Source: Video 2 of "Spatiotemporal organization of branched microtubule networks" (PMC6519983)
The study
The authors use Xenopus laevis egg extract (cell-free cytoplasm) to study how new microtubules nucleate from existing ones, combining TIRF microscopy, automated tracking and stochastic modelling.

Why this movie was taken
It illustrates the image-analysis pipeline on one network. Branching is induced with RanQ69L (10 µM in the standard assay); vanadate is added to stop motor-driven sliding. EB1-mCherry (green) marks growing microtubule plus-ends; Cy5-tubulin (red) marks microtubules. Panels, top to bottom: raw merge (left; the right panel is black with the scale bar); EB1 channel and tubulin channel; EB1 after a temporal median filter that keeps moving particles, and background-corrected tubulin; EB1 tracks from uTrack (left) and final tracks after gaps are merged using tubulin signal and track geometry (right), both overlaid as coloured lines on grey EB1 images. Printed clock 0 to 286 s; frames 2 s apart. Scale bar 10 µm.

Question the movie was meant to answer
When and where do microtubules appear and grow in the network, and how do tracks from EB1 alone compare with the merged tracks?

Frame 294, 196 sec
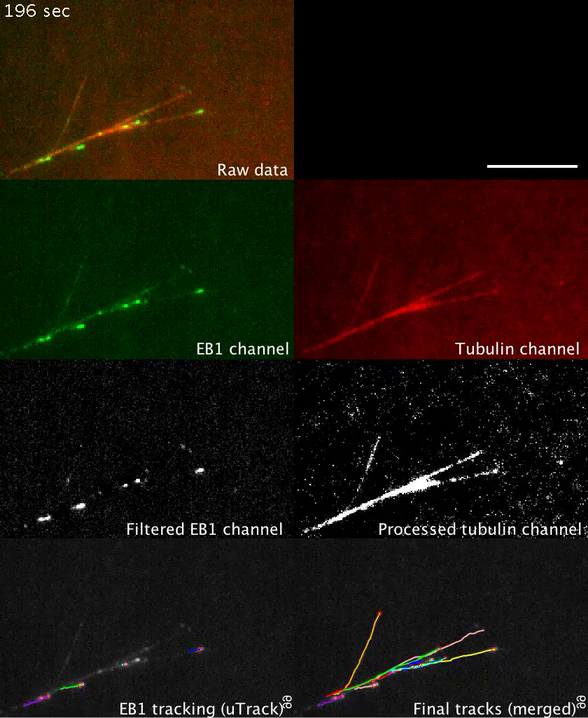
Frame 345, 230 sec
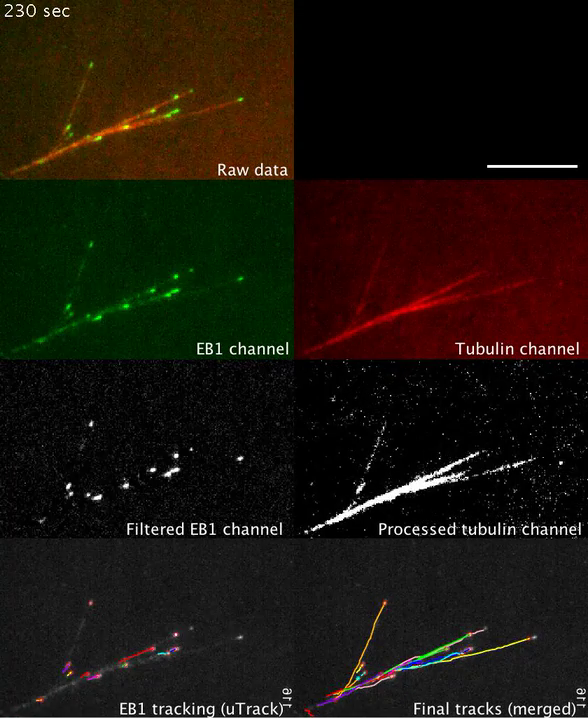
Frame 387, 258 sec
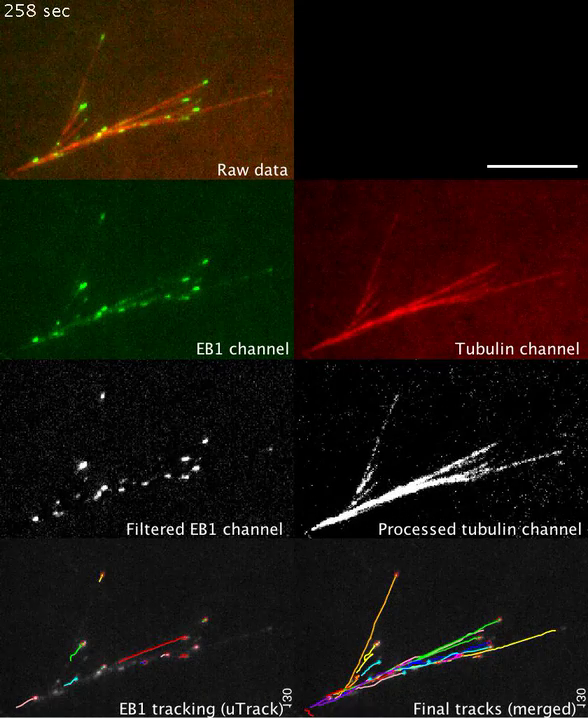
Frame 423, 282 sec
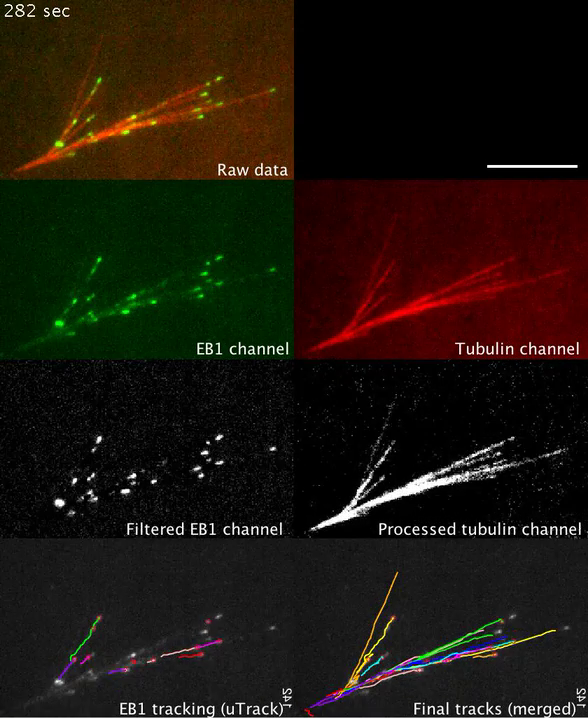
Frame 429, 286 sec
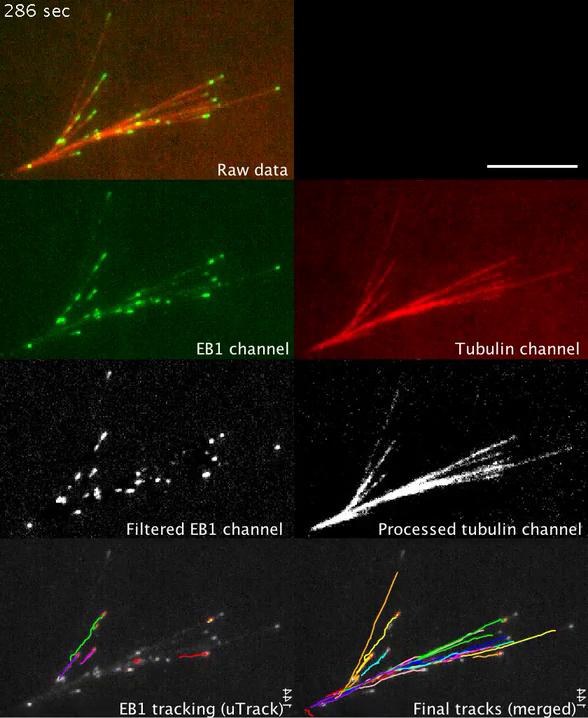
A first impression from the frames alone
A secondary fan grows from one small base, with successive arms at progressively smaller angles and none on the outer side of the first arm. Seen: after about 218 s more EB1 ends leave the same base, and by 276-286 s two shorter Cy5-tubulin arms stand beside the first steep arm. They lie between it and the mother, and each later arm appears shallower to the mother than the one before. No arm is seen on the outer side of the steep arm. Inference: a second-generation cascade on the steep arm would produce this if nucleation is biased to one face. A cluster of nucleators on the mother at the fork would also produce it. A one-sided fill could reflect the confining glass surface, or microtubules outside the TIRF field.

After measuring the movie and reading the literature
Mixed origins behind a one-sided microtubule fan
In one network, the small fan beside a steep side branch is real, but of its seven tracked ends two first appear on the side branch itself while at least two come from further back on the mother, and its one-sided look is not a general rule.

This concerns one fork in one network, with no nucleator labelled, so where each microtubule was born is inferred from where its growing end first appears.

A steep side branch (A) leaves the mother bundle at about 43 degrees. From about 220 s new plus ends appear beside it, and by the end two shorter tubulin arms, B and C, fill the wedge between A and the mother. No EB1 end above threshold moves on A's outer side; four hits that seemed to are one comet still on the mother. The fan and its one-sidedness are real here.

Two parts of the description fail. The arms do not become steadily shallower: A is steeper than B and B than C, but B and C appear together, and later ends D, E and F leave at 22, 28 and 20 degrees. Nor do they share one base. Of seven ends, two (C, F) travel along the mother and turn off at the fork, C from more than 4 um upstream. Two (B1, B2) light up on A itself, 1.7-1.9 um from the mother, 0.2 um and 10 s apart. Three are ambiguous. Tubulin at that spot then rises two- to threefold while A further out stays flat, though ends passing from the base add to the later rise. Weak EB1 was already near the spot at 212-220 s, so a paused end restarting is a live alternative to birth.

The inward fill needs no special face. Most branches are shallow to their parent (median 0, SD 9 degrees), so later daughters of the mother tend to fall inside an unusually steep arm. The angles here exceed that spread, so bending or depth probably also matters, and I did not test this against the simulated networks. Across five forks in four movies, three fill only inward, one (Video 1) fills on both sides, and one cannot be ordered. Two of two starts on A lying inward is no evidence of bias.

The source paper shows this network only to illustrate tracking, and its models already let daughters branch. Several microtubules from one TPX2/augmin punctum are known with purified proteins. What is left is one example in extract of a side branch apparently starting two microtubules at one place. Overall: expected biology with mixed parentage.

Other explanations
1. Nucleation biased to one face of arm A: about 3%. For: 2 of 2 starts bend to the mother side. Against: n = 2; Video 1 has an outer-side arm (5-6 px off the first arm's line, second tubulin ridge at y = 170 beside y = 163), which makes 1 of 5 forks two-sided.
2. One nucleator cluster on the mother at the fork as the sole source: about 3%. Against: C and F come from upstream; B1, B2 first appear 1.7-1.9 um out on A. D and E could still arise there.
3. Local hot spot on A making B1 and B2 (compatible with the main explanation): about 50%. For: two starts 0.2 um and 10 s apart. Against: n = 2, no label, a third start (G) not separable.
4. Rescue or restart of a short or paused microtubule on A rather than birth: about 25% for at least one of B1, B2. For: weak EB1 near the site at 212-220 s. Against: tubulin there not above distal A before 222 s.
5. Glass or TIRF depth hides outer arms: untestable here, about 10% as a contributor.
6. Drift, display or tracking artefact: below 2%; raw EB1 and tubulin agree.

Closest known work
PMC6959992 (Alfaro-Aco 2020; opened, passages) is nearest: with purified proteins, 'multiple microtubules can be generated from the same puncta' of TPX2/augmin, presumably from neighbouring gamma-TuRCs. Same: repeated starts at one resolution-limited spot. Left as new: one unlabelled example on a side branch in extract, with 10 s between starts.
PMC6519983 (source; opened, passages and figures): same network, autocatalytic branching, shallow angles, bias to older lattice; does not separate parentage at this fork.
PMC10284841 (opened, passages): branched networks near chromosomes; speculates that motors could free a branch site for a new round; motors are blocked here.
PMC6959270, PMC6959987 (search abstracts only, not opened): TPX2 condensates on microtubules; Drosophila branching reconstitution.

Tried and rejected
Progressive shallowing: rejected by angle fits. Single mother base for all arms: rejected by kymographs. Apparent outer comets: a line-extrapolation effect. A tubulin blob at the B site before 222 s not used: its background-subtracted value was no higher than distal A. Third start at the spot: not separable. Comets were linked by hand from sub-pixel detections. Videos 3, 4, 6, 7 not opened; the simulated forks in Videos 3 and 4 would test the inward-fill argument and were not measured.

